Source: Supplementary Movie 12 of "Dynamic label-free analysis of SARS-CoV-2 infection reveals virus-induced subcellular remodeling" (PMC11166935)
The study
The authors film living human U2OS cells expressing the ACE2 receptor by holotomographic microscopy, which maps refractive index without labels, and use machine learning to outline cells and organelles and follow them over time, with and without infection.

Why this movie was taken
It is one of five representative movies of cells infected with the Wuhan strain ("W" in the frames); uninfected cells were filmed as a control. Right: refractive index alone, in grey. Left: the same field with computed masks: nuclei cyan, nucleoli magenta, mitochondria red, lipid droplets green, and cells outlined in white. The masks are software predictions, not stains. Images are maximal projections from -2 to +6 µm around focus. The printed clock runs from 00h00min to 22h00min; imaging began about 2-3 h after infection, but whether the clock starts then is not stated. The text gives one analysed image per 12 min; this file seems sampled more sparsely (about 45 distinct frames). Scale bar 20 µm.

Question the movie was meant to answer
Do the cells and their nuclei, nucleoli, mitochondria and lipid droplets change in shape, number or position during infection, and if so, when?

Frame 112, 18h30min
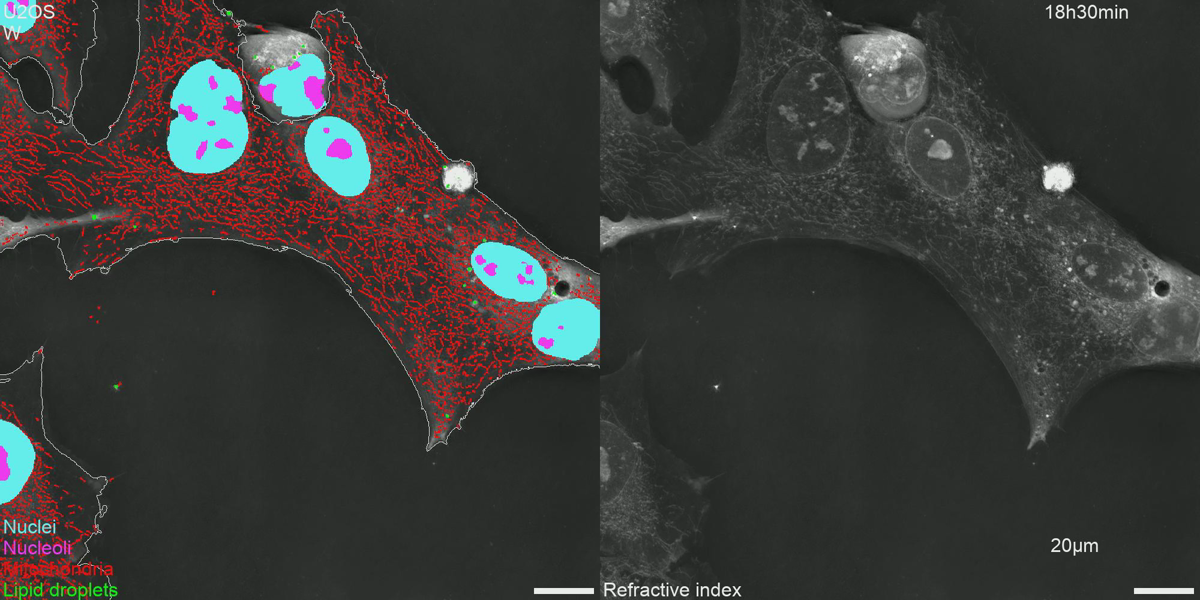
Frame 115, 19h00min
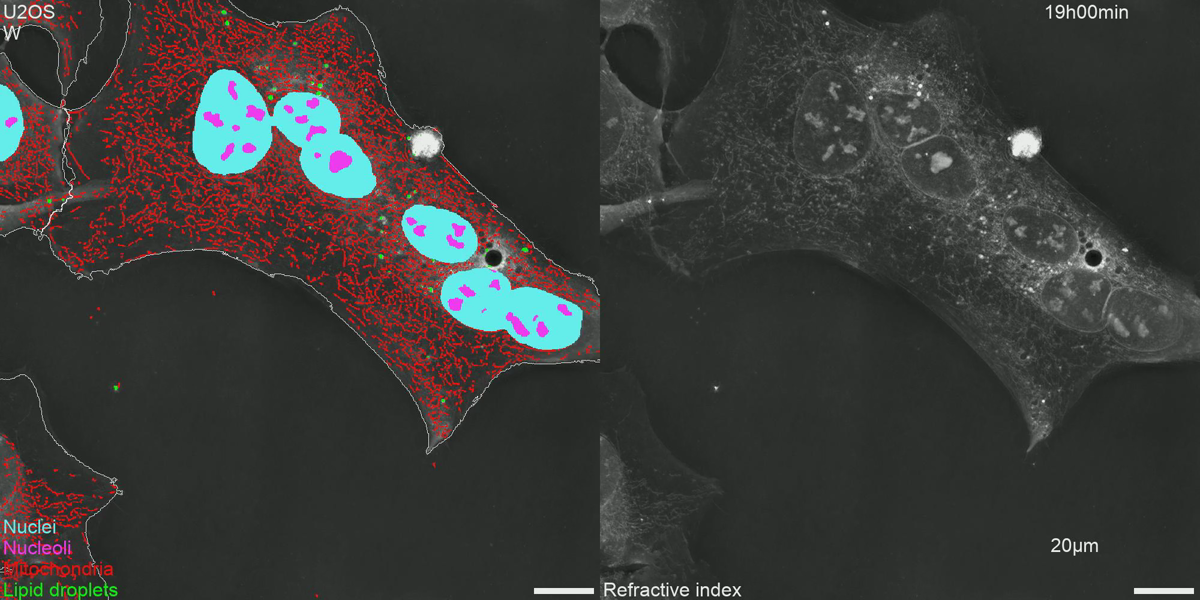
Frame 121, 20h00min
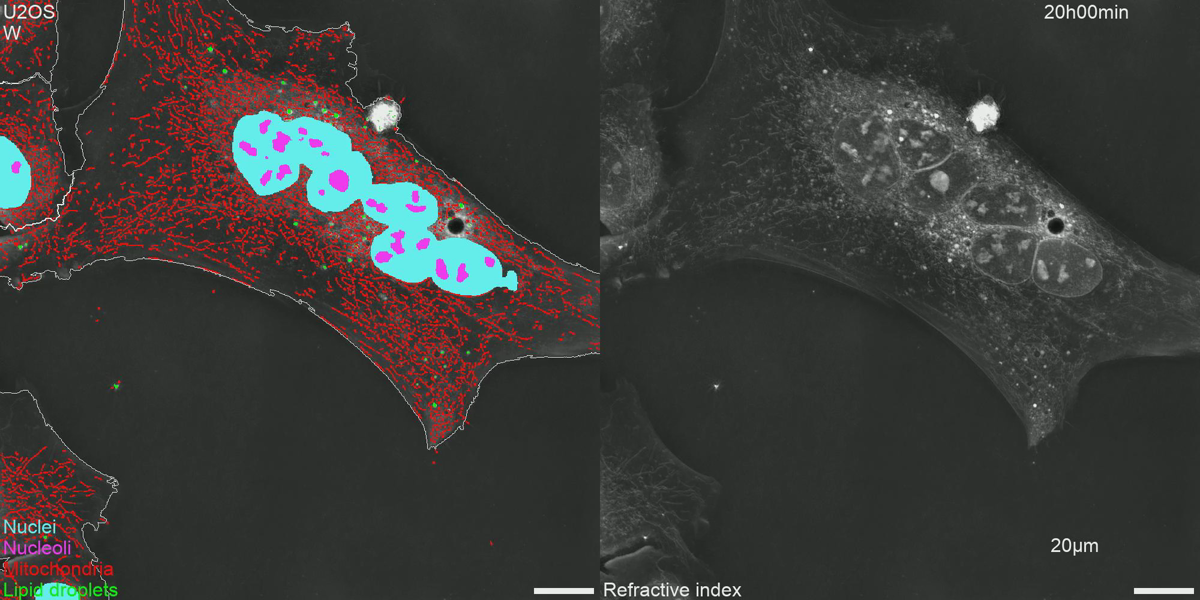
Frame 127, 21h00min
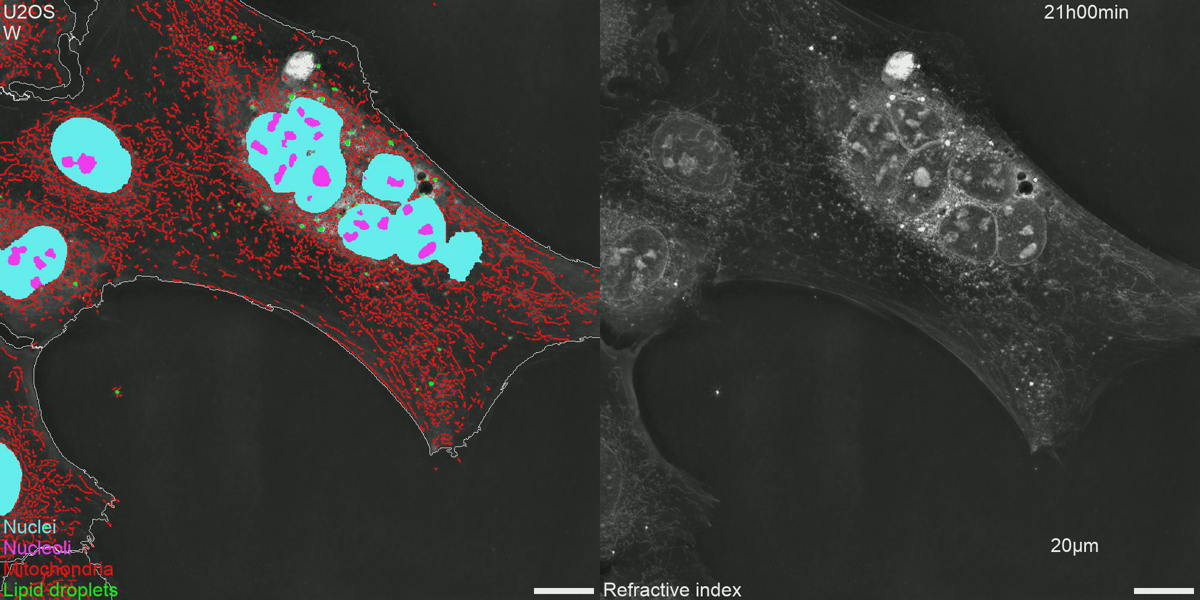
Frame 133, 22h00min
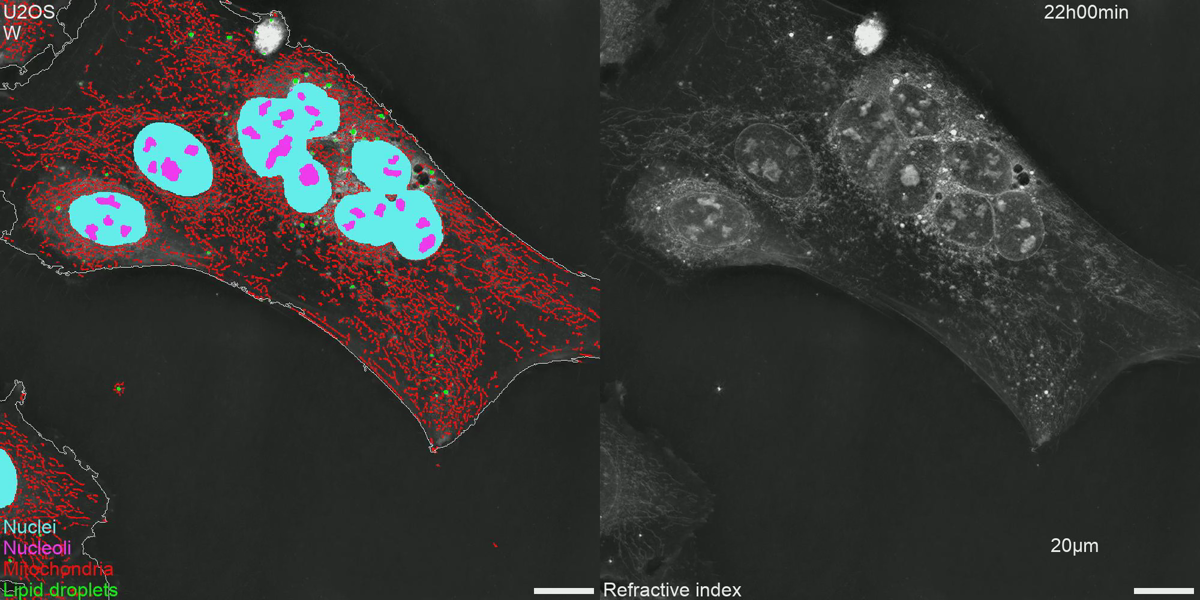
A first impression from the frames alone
Nuclei fold from a chain into a ring around dense granules while keeping separate rims. Seen: the nuclear chain shortens from about 120 µm at 19h00min to 75 µm at 20h00min and 60 µm at 21h00min. It then forms a two-row ring around a granule-rich centre. Each nucleus keeps its rim and flattened contacts. The sheet's lower tip stays anchored and the cytoplasm stays spread. Known: nuclei clump centrally in spike/ACE2 U2OS syncytia (PMC8104966). Inference: pooled centrosomes and Golgi may form one organising centre that pulls nuclei in by dynein, with the granules marking it. Actomyosin flow is the alternative. The folding geometry and the filled centre are the parts worth explaining.

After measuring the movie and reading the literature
Nuclei pack together after infected cells fuse
In one group of fused infected cells, a line of six nuclei roughly halves in length within two hours and packs into a compact block while the visible cell outline barely moves, and a similar approach of nuclei was measured once in cells fused without virus.

What drives this movement cannot be tested here: no centrosome, Golgi or motor is marked, and the authors say the method does not detect Golgi or cytoskeleton.

What is seen, in one syncytium: six nuclei lie in a loose diagonal chain at 19h00 and gather over two hours. The distance between the end nuclei falls from 128 to 78 to 57 µm, then stops (63 µm at 22h00). Placement error is about 8 µm either way. Each nucleus keeps its rim and pushes flat against its neighbours. The visible outline shows no matching contraction. The first reader's numbers are therefore right, though the file holds one real image per 30 min.

The geometry was over-read. The third nucleus sits inside the outline of the others at 7 of 7 time points, and the chain keeps its direction while shortening. This is compaction into two staggered rows, not folding into a ring. A bright pocket lies between the two groups of three and its brightness rises, which speaks for the reader; but it includes nuclear rims, and spot density stays within counting noise. The approach is one-sided: 34-55 µm on the right, 5-11 µm on the left.

Clusters of nuclei appear in 3 of 3 fusing movies opened and not in the one control. Approach was measured in one of them, without virus: two recognisable nuclei come from 137 to 86 µm and the group ends as a two-row block. Nuclei in an arc around a large granule pool are clear in Movie 8 only.

The force is inferred. Dynein gathers nuclei after myoblast fusion. A surface flow is not excluded: attached debris drifted 66 µm the same way, but its steps matched the nuclei poorly (r = 0.53, six intervals) and it kept going after shortening stopped. Tubulin patterns differ between infected and Syncytin-1 syncytia although both cluster, which argues against, but does not exclude, a single microtubule focus.

The paper already reports quick clustering upon fusion, with droplets in the zone, and its figures show separate rims, two-row clusters, and nuclei ringed around a granular, NSP3-positive centre. Spike/ACE2 syncytia without infection also clump nuclei centrally. Fig. 4 plots no inter-nuclear distance, so one time course is the only addition. A useful next test is to film nuclei, centrosomes and surface beads through Syncytin-1 fusion, adding microtubule, dynein or myosin inhibitors after border loss.

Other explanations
1. Surface or actomyosin flow carrying nuclei (about 30% as main driver). For: an attached debris ball moved 66 µm in the direction of nuclei 4-6. Against or undecided: step by step the ball and right-hand nuclei correlate only r = 0.53 over 6 intervals; the ball makes its largest step (26 µm) at 20h30-21h00, when the nuclei move 12, and it keeps moving 7-8 µm per interval when shortening has stopped. Not excluded.
2. Whole-sheet contraction (about 5%). Against: area, edge and tip show no matching change. Limited because part of the sheet lies outside the field.
3. Drift, mask error or repeated frames (under 5% for the shortening). A background speck stays put, rims are visible in raw refractive index. Masks merge nuclei and add a false lobe at frames 121-130, so they were not used for centres.
4. Virus-specific organising centre with granules at its core (about 10%). For: Movie 8 (1 of 3 fusing movies) and a fixed syncytium in Supplementary Fig. 8 show nuclei around a granular centre; gap brightness rises in the main movie. Against: packing also in Movie 17 without virus; no spot enrichment; flat tubulin in 77% of infected against 20% of Syncytin-1 syncytia although both cluster.

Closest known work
Nearest: PMC11166935 (source; opened). Same event, with and without virus, including nuclei around droplet zones. Left as new: one measured time course and the row geometry.
PMC8104966 (opened, keyword passages): spike/ACE2 U2OS co-culture, nuclei 'clump in center of syncytium' at 24 h. Same endpoint without infection; no kinetics in the passages read.
PMC9917663 (opened, keyword passages): review; nuclei of fused myoblasts move to central nuclei by dynein with Par6. Same kind of movement, other cell type, tested by depletion.
PMC2788420 (abstract only): centrosome proteins on nuclei after fusion with myoblasts.
Other searches gave no closer match.

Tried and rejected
Ring geometry (third nucleus inside the hull 7 of 7 times). Hinge-like folding (axis constant). Granule enrichment of the centre (within counting noise). Whole-sheet contraction. Ball as proof of flow (r = 0.53, n = 6, inconclusive; ball positions at frames 127 and 130 by eye because tracking missed them). Nuclear masks for centres. The far-cytoplasm reference in a check was too small at frames 115-118 to use. Movie 10 was judged by eye only; no distance was measured there.

